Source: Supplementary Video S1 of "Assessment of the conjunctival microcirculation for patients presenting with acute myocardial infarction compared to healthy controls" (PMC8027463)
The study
The authors film the small blood vessels of the conjunctiva in hospital inpatients with a recent heart attack and in age- and sex-matched controls, using an iPhone 6s fixed to a slit-lamp biomicroscope. From the videos they measure vessel diameter, axial velocity, blood volume flow and wall shear rate.

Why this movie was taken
It is an example of the processed, stabilised footage used for measurement, from the left eye, nasal side. Whether the person is a patient or a control is not stated. Single greyscale panel, no dye or label; vessels appear dark on a lighter background, and intensity changes along a vessel reflect red blood cell movement. Vessels were not classed as arterioles or venules. Original videos were 5-10 s at 60 frames per second, registered to the sharpest frame; the file has 36 frames, and their real spacing is not stated. No scale bar or clock.

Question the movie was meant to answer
What can be seen of the conjunctival vessels, and of blood movement within them, in one stabilised field of view?

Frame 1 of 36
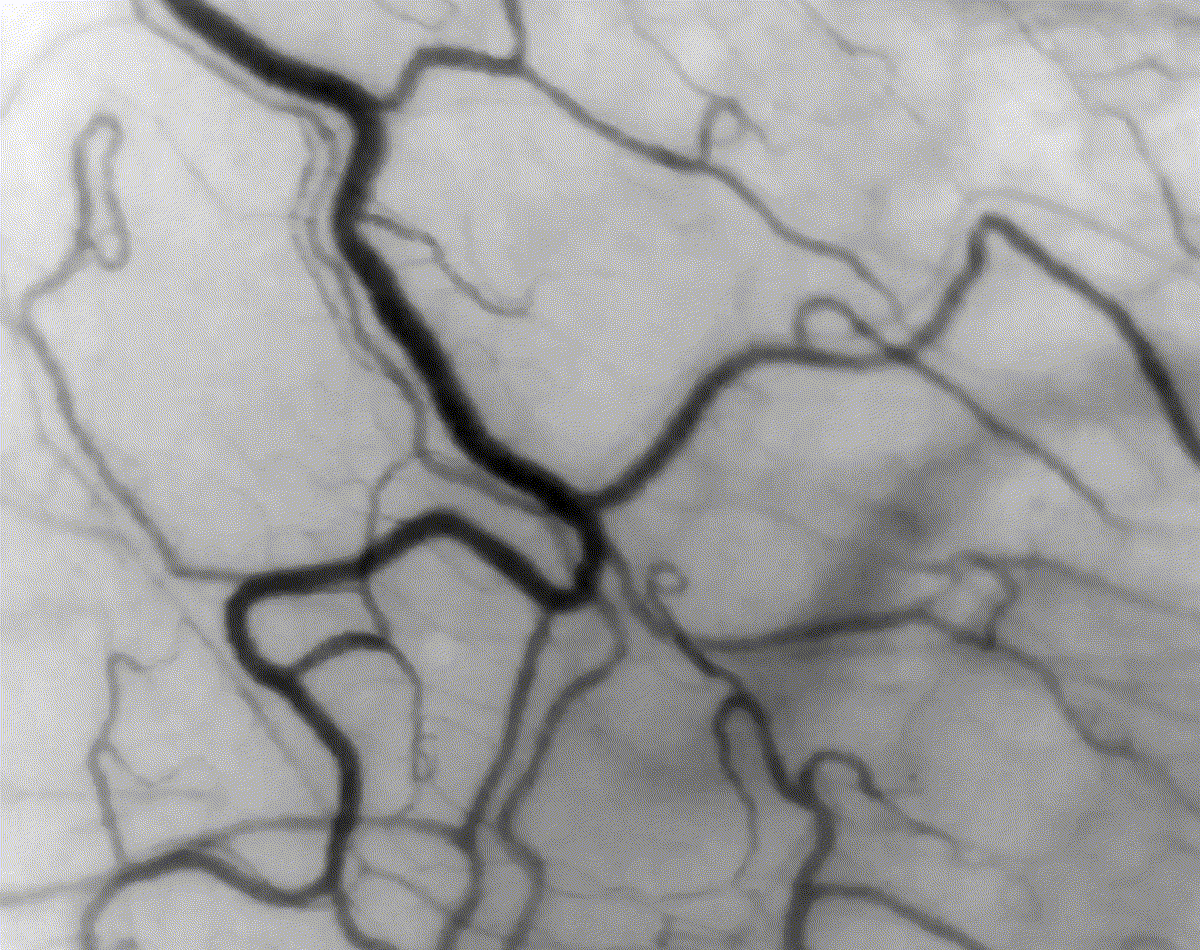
The bulbar conjunctiva is a thin, transparent mucosa over the white sclera, and its microvessels show up here because haemoglobin in packed red cells absorbs light. What we see is therefore the red cell column; the vessel wall and the cell-poor plasma beside it are nearly invisible. Arterioles normally feed capillaries, which drain into wider venules, with flow set by the pressure gradient, vessel calibre and blood viscosity. The movie probes how red cells travel through this network, the basis for estimating velocity, volume flow and wall shear rate after a heart attack.

At this moment the network is filled with blood. The broadest, darkest vessel carries the thickest red cell column and connects with several narrower branches along its winding course. It is probably a collecting venule, and the thin, paler vessels following it could be its companion arterioles, but calibre alone cannot settle that without flow direction. Fine vessels form loops and hairpins, and some overlap without necessarily joining. The diffuse dark bands beneath the sharp vessels are probably deeper episcleral vessels, out of focus. The wide columns look continuous, while thinner vessels darken unevenly, perhaps from varying red cell content or depth. One frame cannot show whether, or which way, blood is moving.

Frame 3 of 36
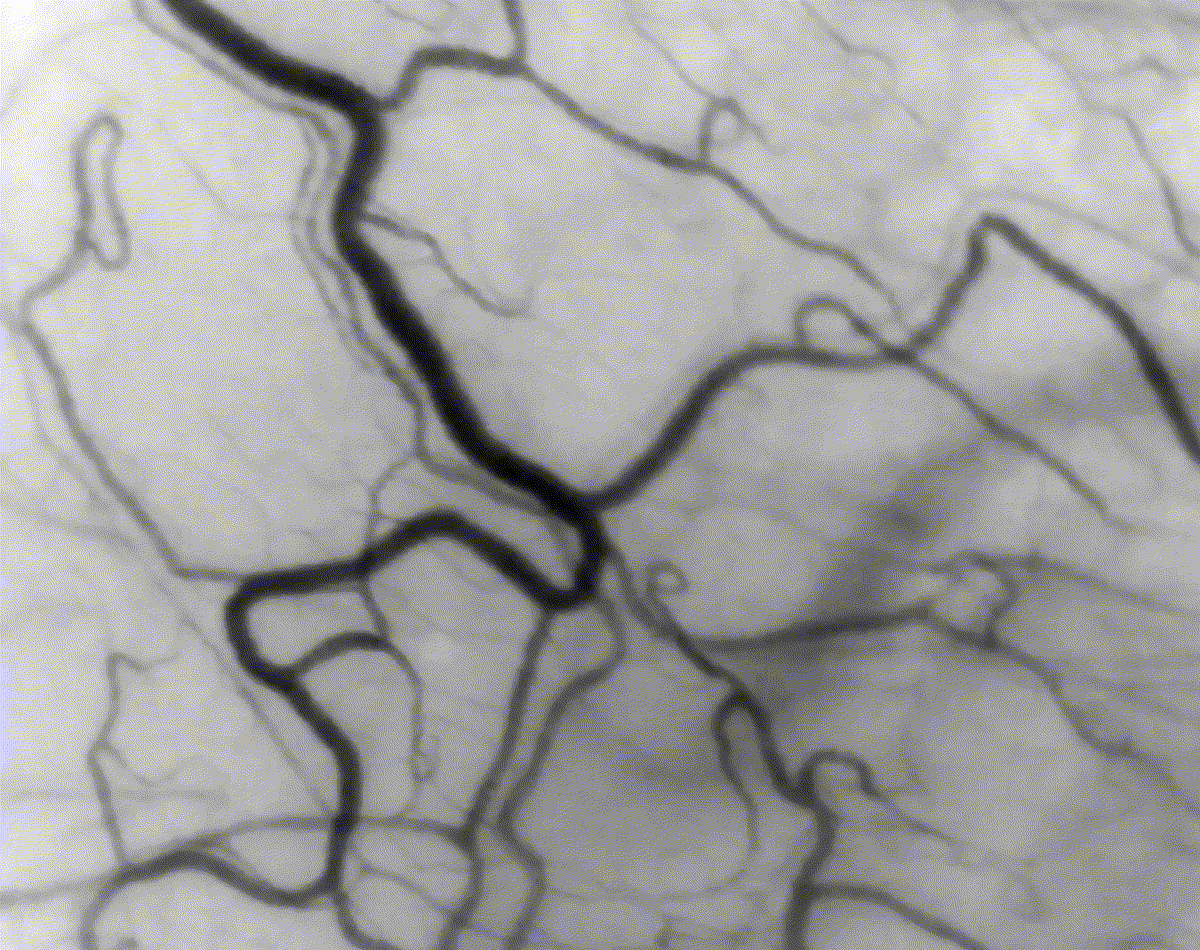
The conjunctival network is already carrying blood along its finer vessels, while its calibres, bends and junctions stay the same. In the long thin vessel that runs from the hairpin loop, alternating darker and paler stretches of the red cell column slide toward the broad vessel, by roughly two thirds of the thin vessel's own width over this interval. The column of the upper side branch also slides toward the broad vessel. These stretches are probably cell-rich and plasma-rich lengths of blood. Both vessels bring blood in, which supports the broad vessel as a collecting venule. No constriction or dilation shows, as expected over so few frames, because smooth muscle usually changes arteriolar diameter over seconds.

The broad vessel's dark column looks unchanged because densely packed cells are replaced by others with almost no change in absorption, so movement there is only a faint ripple. In other healthy eyes, conjunctival venular blood averages about 0.5 millimetres per second [PMC6451216], roughly one red cell length per frame at the original 60 frames per second. Without a scale or a clock, the speed here can only be given per frame and relative to vessel width.

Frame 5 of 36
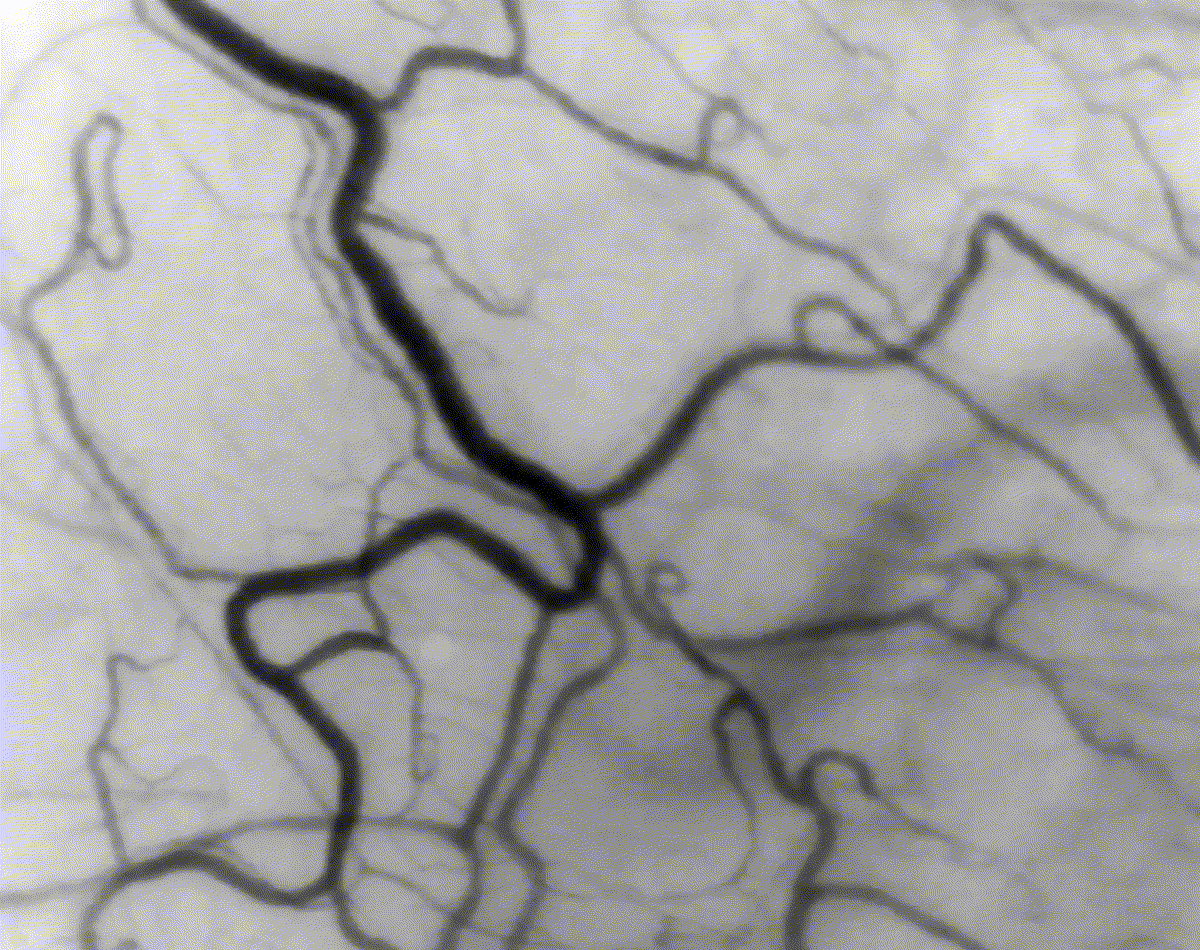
Blood keeps moving through the conjunctival network while every vessel holds its calibre. In the long thin vessel below the hairpin, the pale and dark stretches advance again by about a third of the vessel's width per frame, still toward the broad vessel. The short side branch on the broad vessel's other flank and the upper side branch also carry their column toward it. Three tributaries that all run inward make the broad vessel a collecting venule, by the usual rule that venular flow gathers into larger vessels and arteriolar flow divides into smaller ones [PMC5384077].

Some of the finest loops, such as the small curled one below that side branch, look slightly less complete. A passing plasma gap could do this, because a capillary carries cells almost in single file, but so could a small change in focus, and this one difference is too slight to decide. The diffuse, probably episcleral bands stay aligned with the sharp vessels above them. The conjunctiva is only loosely attached to the tissue beneath, so this suggests little sliding here.

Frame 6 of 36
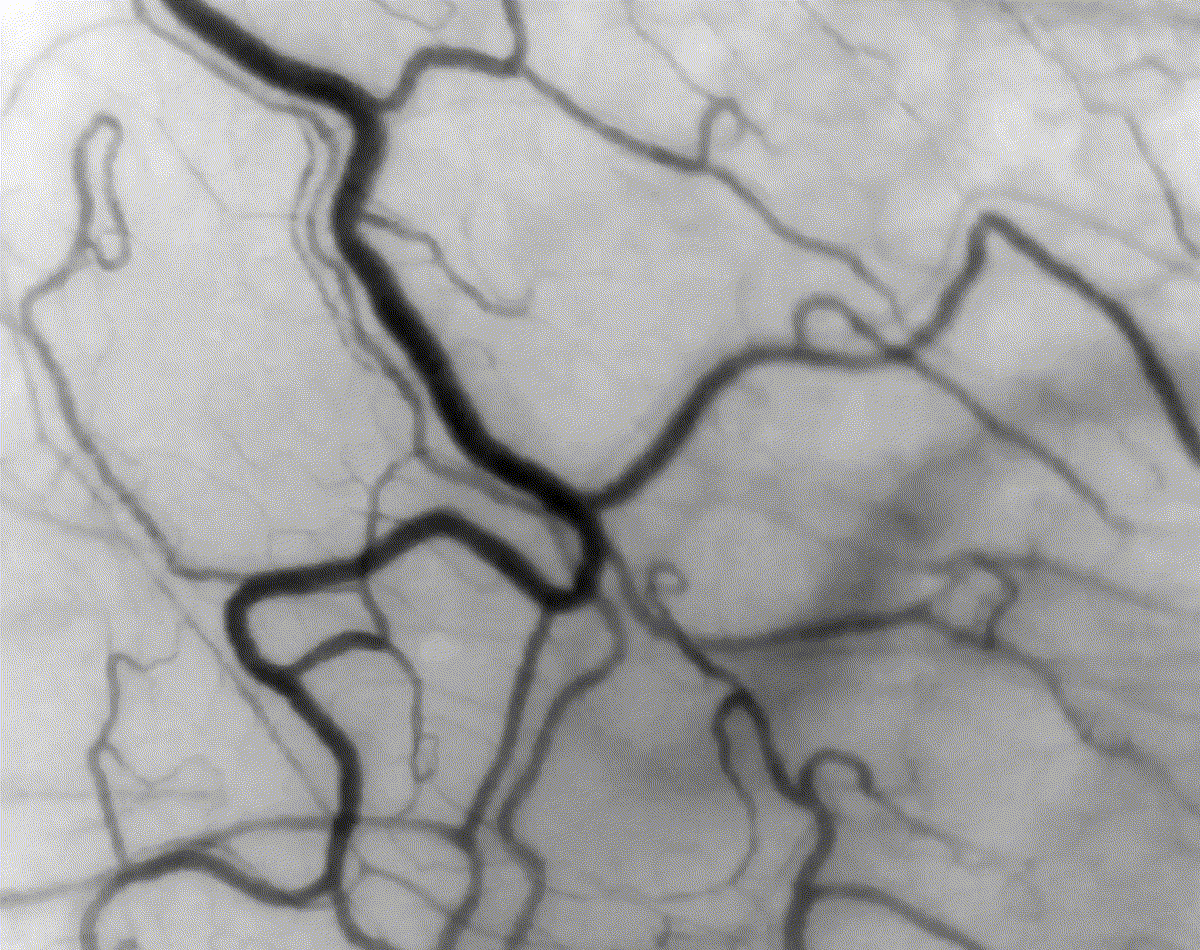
The conjunctival columns move on by one small step, with calibres and filling unchanged. The upper side branch, the short side branch and the long thin vessel all shift their pattern of darker and paler blood slightly toward the broad vessel, as before. The hairpin loop and the two thin vessels beside the broad one also look crisper. Because separate vessels sharpen together while their blood keeps moving at a steady pace, a change in focus explains the crispness better than new red cells arriving in each. That also weakens the earlier suggestion that a plasma gap made some fine loops look incomplete.

The two thin companions stay patchy, with darker and paler stretches along their length. Uneven red cell spacing would produce this, since a narrow vessel holds few cells across its width, but so would a vessel weaving through different depths. A single step is too short to tell for these two: if the patches are blood, they should travel along the vessel, and if they are depth, they should stay put.

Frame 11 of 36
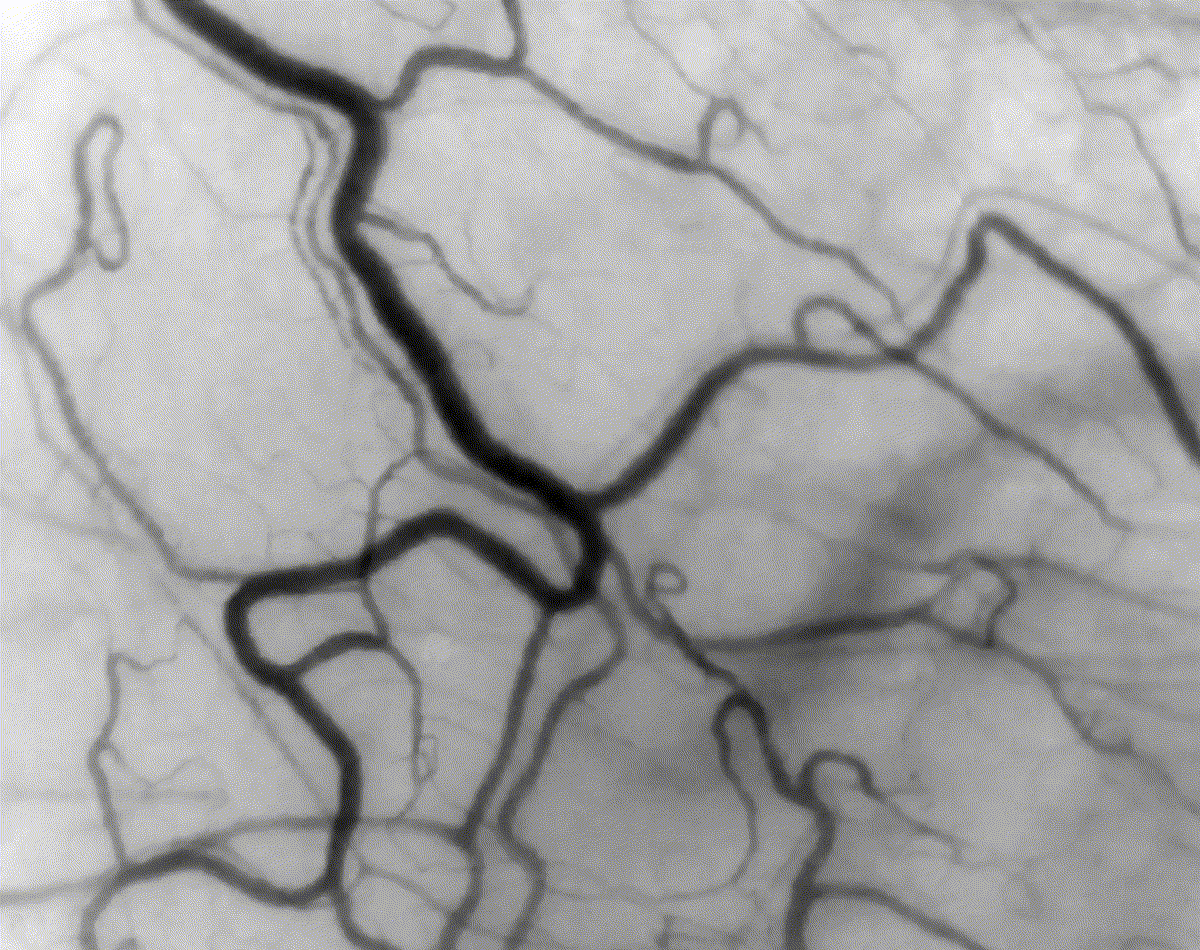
Blood streams along the patchy thin companion nearest the broad vessel, which answers the earlier test: its darker and paler stretches travel, so they are mainly uneven red cell content. The movement is unexpected in its layout. In the stretch before the two companions part, blood runs against the broad vessel's flow. In the inner companion farther along, it runs the opposite way, so the two streams approach each other. Both move at roughly twice the speed per frame of the long thin vessel. The outer companion is too faint to judge here.

The tributaries continue to empty into the broad vessel, and within it a faint ripple moves toward its widest end, at around two thirds of its width per frame. Several fine vessels far apart are easier to trace, which still fits a focus change better than capillaries newly filling.

Steady calibre matters for the measurement: volume flow scales with velocity times diameter squared, and wall shear rate with velocity divided by diameter. With diameter this stable, any short-term variation in either would come mainly from red cell velocity.

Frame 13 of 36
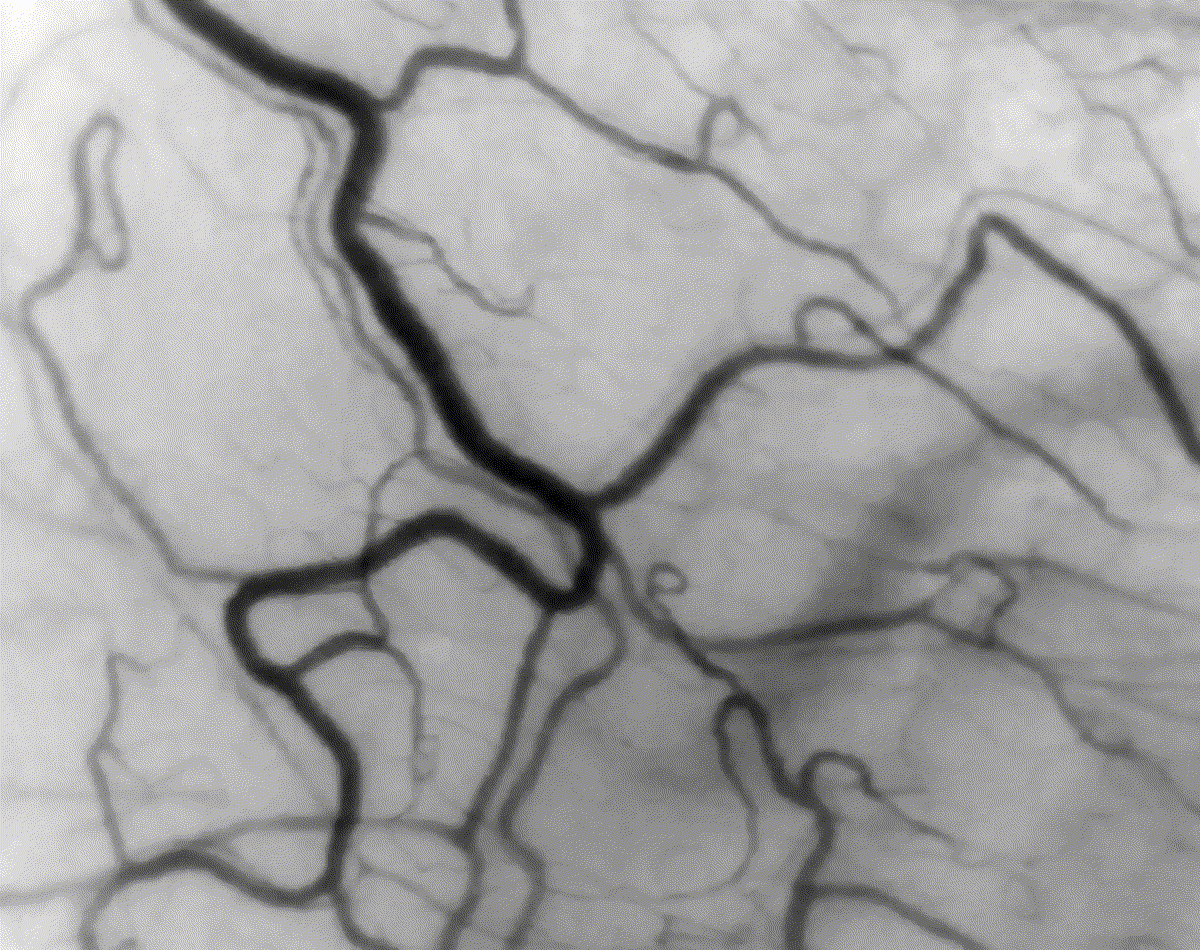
Blood continues to converge on the broad vessel while calibres hold and every main column stays filled. The pattern in the long thin vessel moves about a third of its width per frame toward the broad vessel, and the upper side branch's column moves in at about the same pace. The nearer stretch of the right-hand branch carries blood inward about three times faster. A wider tributary normally drains more tissue, so faster flow in the wider vessel fits a venular tree whose branches gather volume toward the trunk.

Several fine vessels soften together, including the thin strands to the left of the broad vessel, which fits a focus change rather than capillaries losing their cells. The outer limb of the right-hand branch, beyond its sharp bend, and a short stretch of the upper side branch near the small loop look slightly less even. Part of this is probably moving blood, since unevenly packed cells are travelling through the upper side branch. The patch on the outer limb is too faint over this short interval to follow.

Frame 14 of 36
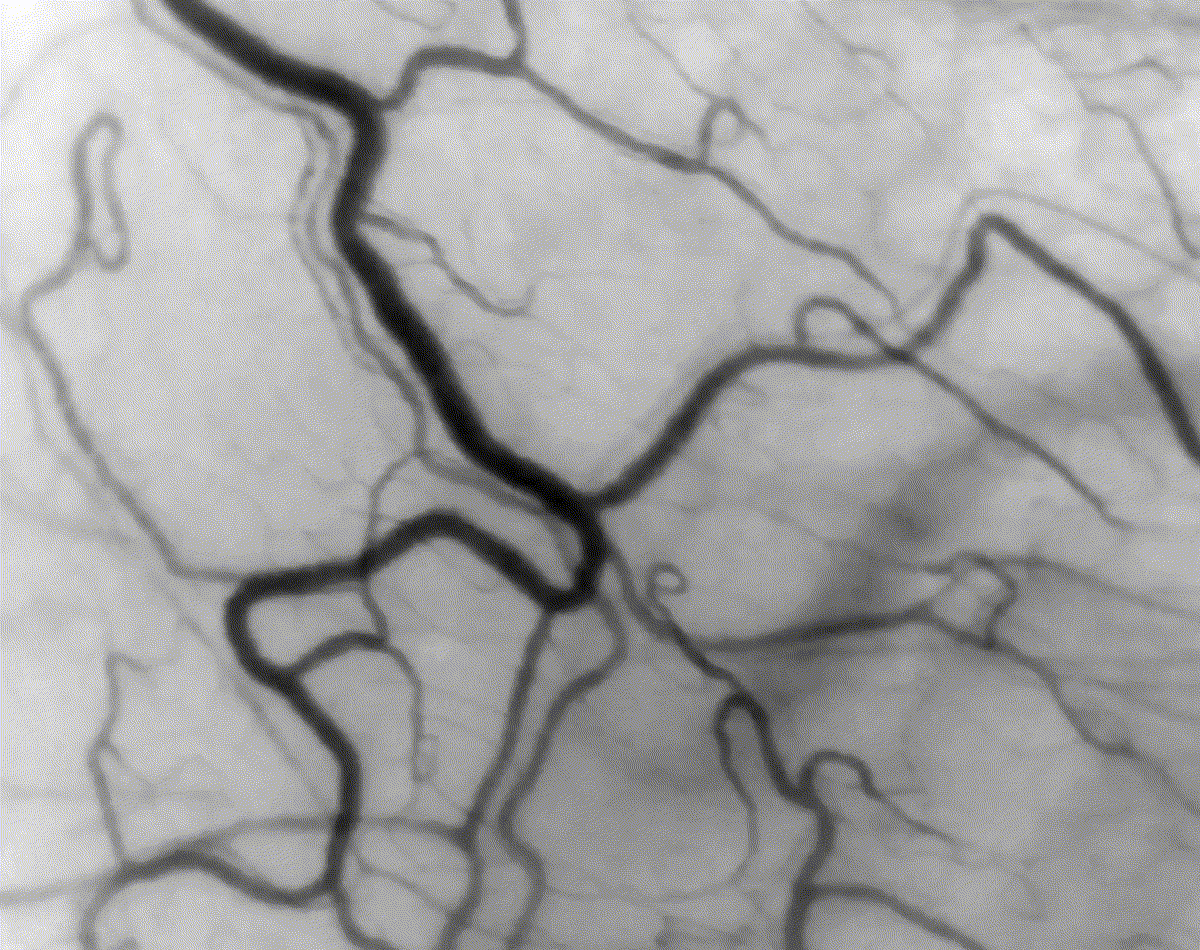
The conjunctival columns advance one further small step, with calibres and junctions unchanged. The upper side branch, the long thin vessel and the thin companion before its fork all move in the directions already established. Several faint strands are easier to trace again, including a tiny curl beside the broad vessel, which still fits shifting focus better than refilling.

The small polygon of fine vessels at the end of the lower right branch keeps all its visible sides dark, so red cells are present around it. Blood in its outer side creeps toward the corner where the polygon meets that branch, more slowly than in the branch itself. If these sides truly join rather than overlap, the polygon is an anastomosis offering blood alternative paths. In other microvascular beds, such links can carry slow or even reversing flow, because the pressure difference across them is small. Here the outer side's flow is slow, but there is no sign of it turning back.

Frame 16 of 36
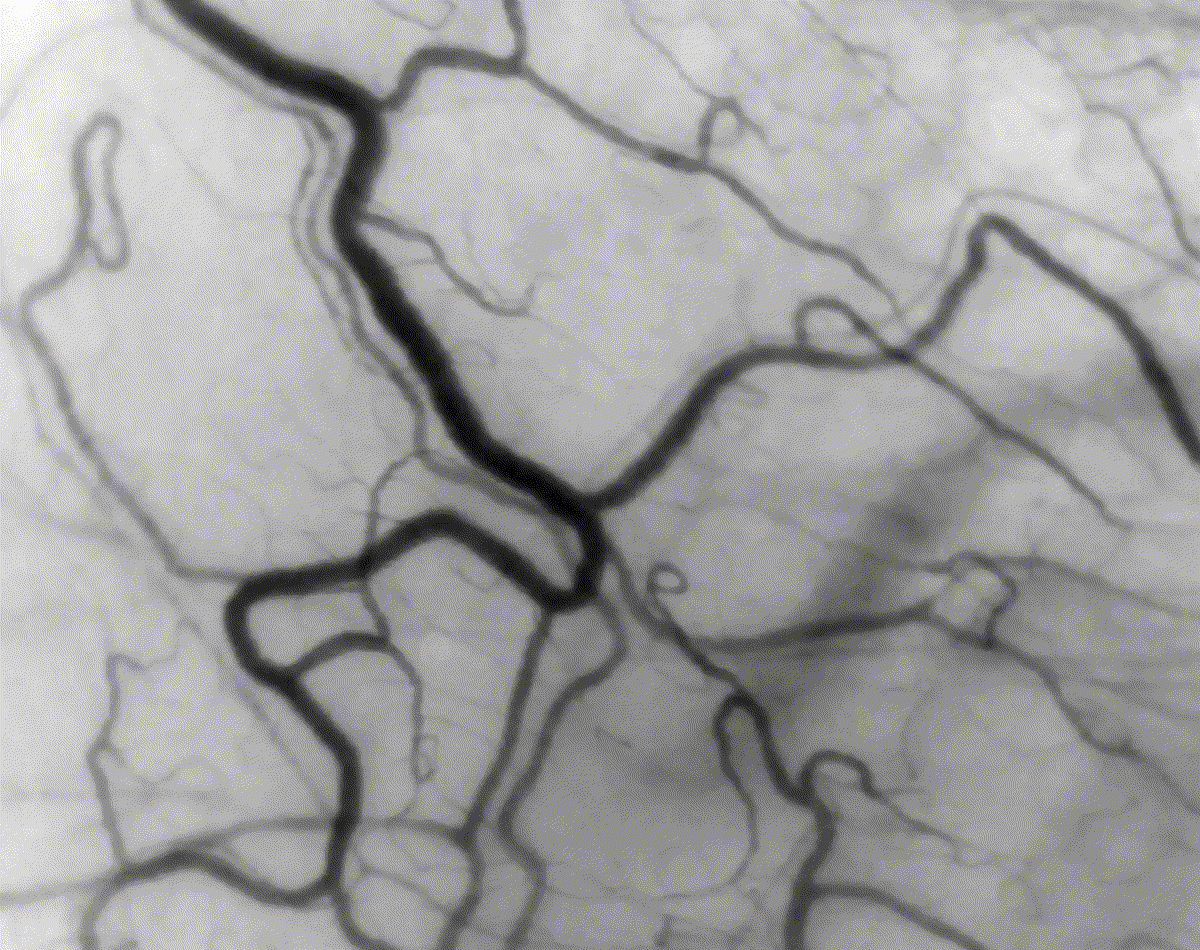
Two blood streams pass over each other where the thin looping vessel meets the right-hand branch. The thin vessel's darker and paler stretches move along its outer arm toward the branch, and on the far side of the meeting point they continue around the loop at the same slow pace. The branch itself moves four to five times faster toward the broad vessel. Blood that mixed there should not keep its own slow speed, so this is probably a crossing, and the darkest point is two stacked red cell columns. The thin vessel then seems to empty into the branch at the other end of its loop, as a small tributary.

The darker stretch of the upper side branch, next to the small loop, stays in place while uneven red cell packing slides through the vessel. That favours a fixed cause for the dark stretch itself, such as a local change in depth, thickness or overlap. Calibres are unchanged, and fine strands sharpen together across the field, which again fits focus better than newly filled capillaries.

